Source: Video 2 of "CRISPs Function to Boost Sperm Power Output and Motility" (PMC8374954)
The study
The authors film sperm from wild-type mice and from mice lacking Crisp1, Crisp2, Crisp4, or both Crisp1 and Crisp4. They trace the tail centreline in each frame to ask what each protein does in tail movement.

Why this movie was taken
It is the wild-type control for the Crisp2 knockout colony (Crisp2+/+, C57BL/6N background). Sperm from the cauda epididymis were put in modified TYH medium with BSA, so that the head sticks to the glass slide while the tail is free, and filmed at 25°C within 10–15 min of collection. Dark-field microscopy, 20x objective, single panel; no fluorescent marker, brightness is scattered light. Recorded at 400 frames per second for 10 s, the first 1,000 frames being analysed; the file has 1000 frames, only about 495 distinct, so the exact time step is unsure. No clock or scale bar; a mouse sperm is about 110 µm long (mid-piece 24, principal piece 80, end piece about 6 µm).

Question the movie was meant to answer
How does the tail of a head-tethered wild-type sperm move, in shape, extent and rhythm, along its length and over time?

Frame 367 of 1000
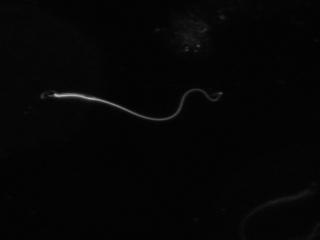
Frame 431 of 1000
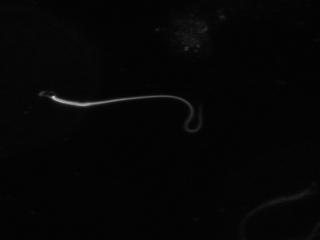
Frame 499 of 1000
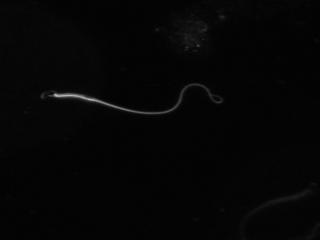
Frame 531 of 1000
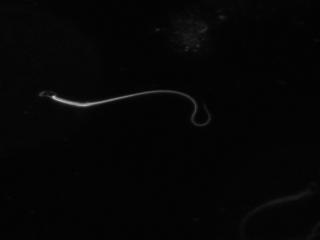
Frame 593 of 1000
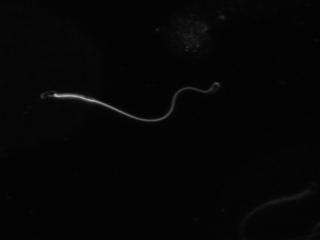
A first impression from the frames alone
The base seems to skip distal beats: reversed holds fall into short and roughly doubled lengths. The notes time four short reversed holds (30-36 file frames) and three longer ones (50-70). About three troughs pass the distal tail per basal cycle. The longer holds before frames 431, 755 and 905 each contain an extra trough that begins beyond the annulus (see frames 400, 742, 883). One reading is that the principal piece offers an opposite bend about every 30-40 file frames, and the stiff mid-piece follows some of these and ignores others. Irregular basal timing would then be counting in units of the distal beat rather than random noise. This goes beyond the notes, which treat the rhythm only as variable. Local dynein switching and a base with a higher bending threshold would produce it, but seven reversed holds are too few to prove quantisation.

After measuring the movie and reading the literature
Mouse sperm's stiff base skips tail waves
In one tethered mouse sperm the stiff front of the tail flips slowly between two bends while the rest sends out two to four waves per full flip cycle, but the lengths of the held bends are spread evenly and do not come in fixed steps.

The deciding test, many hold times from full 10-second recordings of many cells, cannot be run here. On the eight holds available, the result is against the counting idea.

A mouse sperm tail has a stiff mid-piece and a longer, thinner principal piece. The first reader proposed that the mid-piece counts distal beats, so that its reversed bends last one or two of them.

I traced the centreline in every kept frame. Part of the picture holds. The mid-piece is nearly two-state, with a main period near 113-116 file frames; the principal piece has periods near 48 and 34. In 6 of 6 base cycles, two to four troughs pass along the tail. At mid-tail the three longest reversed holds each contain two troughs and the five shorter ones each contain one, though this is less clean at other positions.

The steps are not there. The reversed holds last 28, 30, 38, 42, 50, 58, 66 and 74 frames. Simulated one- and two-beat holds almost never look so even (at most 0.1%). A comb fit is also negative (p=0.85), but it has little power if beats are as irregular as these. If the last two holds are read as one, a two-class fit is slightly preferred. Opposite holds also contain up to three troughs.

One part of the proposal survives. The base returns 4-18 frames after a proximal trough in 7 of 8 events, with locking significant after correction (p=0.008 or 0.036), while the other switch is not locked. A continuous wave would also produce locking, and single-rhythm cells show it strongly. Waves run from base to tip. Whether sliding, torque or a bending threshold links the two regions is untested.

In other movies, 2 of 4 cells show a slow base and faster tail, and 2 of 4 beat one-to-one. With one cell per movie, nothing can be said about genotype. Locking in the two multi-frequency cells is mixed.

The paper reports one frequency per sperm and averaged cycles; Figures 1-5 and Supplementary Figure 3 show no base-to-tail ratio. The nearest paper opened, PMC4448887, reports multiple-frequency beating in 13 of 34 adhered human sperm after 4-aminopyridine and in 1 of 10 control cells. What remains new is modest: the same kind of beat in untreated mouse sperm, with a two-state base and wave counts.

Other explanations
1. Base counts whole distal beats, giving one- and two-beat holds (about 5%). For: extra trough in 3 of 3 longest reversed holds at s=96; locked return. Against: even spread of 8 holds, expected in at most 0.1% of simulations of that model; irregular distal intervals.
2. Weakly coupled base and tail oscillators with a preferred switch phase (about 17%; shades into the best explanation). For: return locked here, p=0.008-0.036 corrected; in Video 4 the opposite-sign switch gives p=0.012 (11 events). Against: only one direction in each cell; Video 6 p=0.52 and 0.056.
3. Tracing, repeated-frame or out-of-plane artefact (about 3%). Against: overlays and frames 367-487 by eye. In Video 4 the far tail is blurred, so its tail counts are less sure.
4. Tethering effect in particular cells: not excluded; 2 of 4 other cells under the same protocol beat 1:1.

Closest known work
Nearest: PMC4448887 (opened, passages). Adhered human sperm: after 4-aminopyridine 13 of 34 cells beat with multiple frequencies, with curvature maps by arc length and an apparent secondary wave; 1 of 10 cells perfused with drug-free medium showed more than one frequency peak. Same: adhered cells, several frequencies, secondary waves. Left as new here: untreated mouse sperm, a two-state mid-piece, and counts of waves per base cycle.
PMC8159377 (opened, passages): same laboratory, tethered mouse sperm; periodic but noisy, large variability in cycle times in wild type and Crisp2 knockout. Differs: whole-tail cycles.
PMC5680276 (opened, passages): tethered human sperm, fundamental plus second harmonic travelling along the tail. Differs: no skipped base cycles seen in what I read.
PMC10063217 and PMC7616081: abstract or opening only.

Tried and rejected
Comb, two-class and gap tests of hold length, then a power check, which showed the comb test weak and the gap pattern strong evidence. Switch thresholds varied: times move a few frames, last reversed hold is one or two. Phase locking at 5-6 positions, both directions, then corrected for positions and signs: my first statement that locking is simply weak in Videos 4 and 6 was too strong, since one switch in Video 4 reaches p=0.012. The shift test has 250 shifts of a short record and is not corrected across cells or directions. Frame-step calibration from caption frequencies failed. First tracing run timed out. NOT RUN, and needed to decide: hold-length distribution over the full 10 s and many cells; not available here.

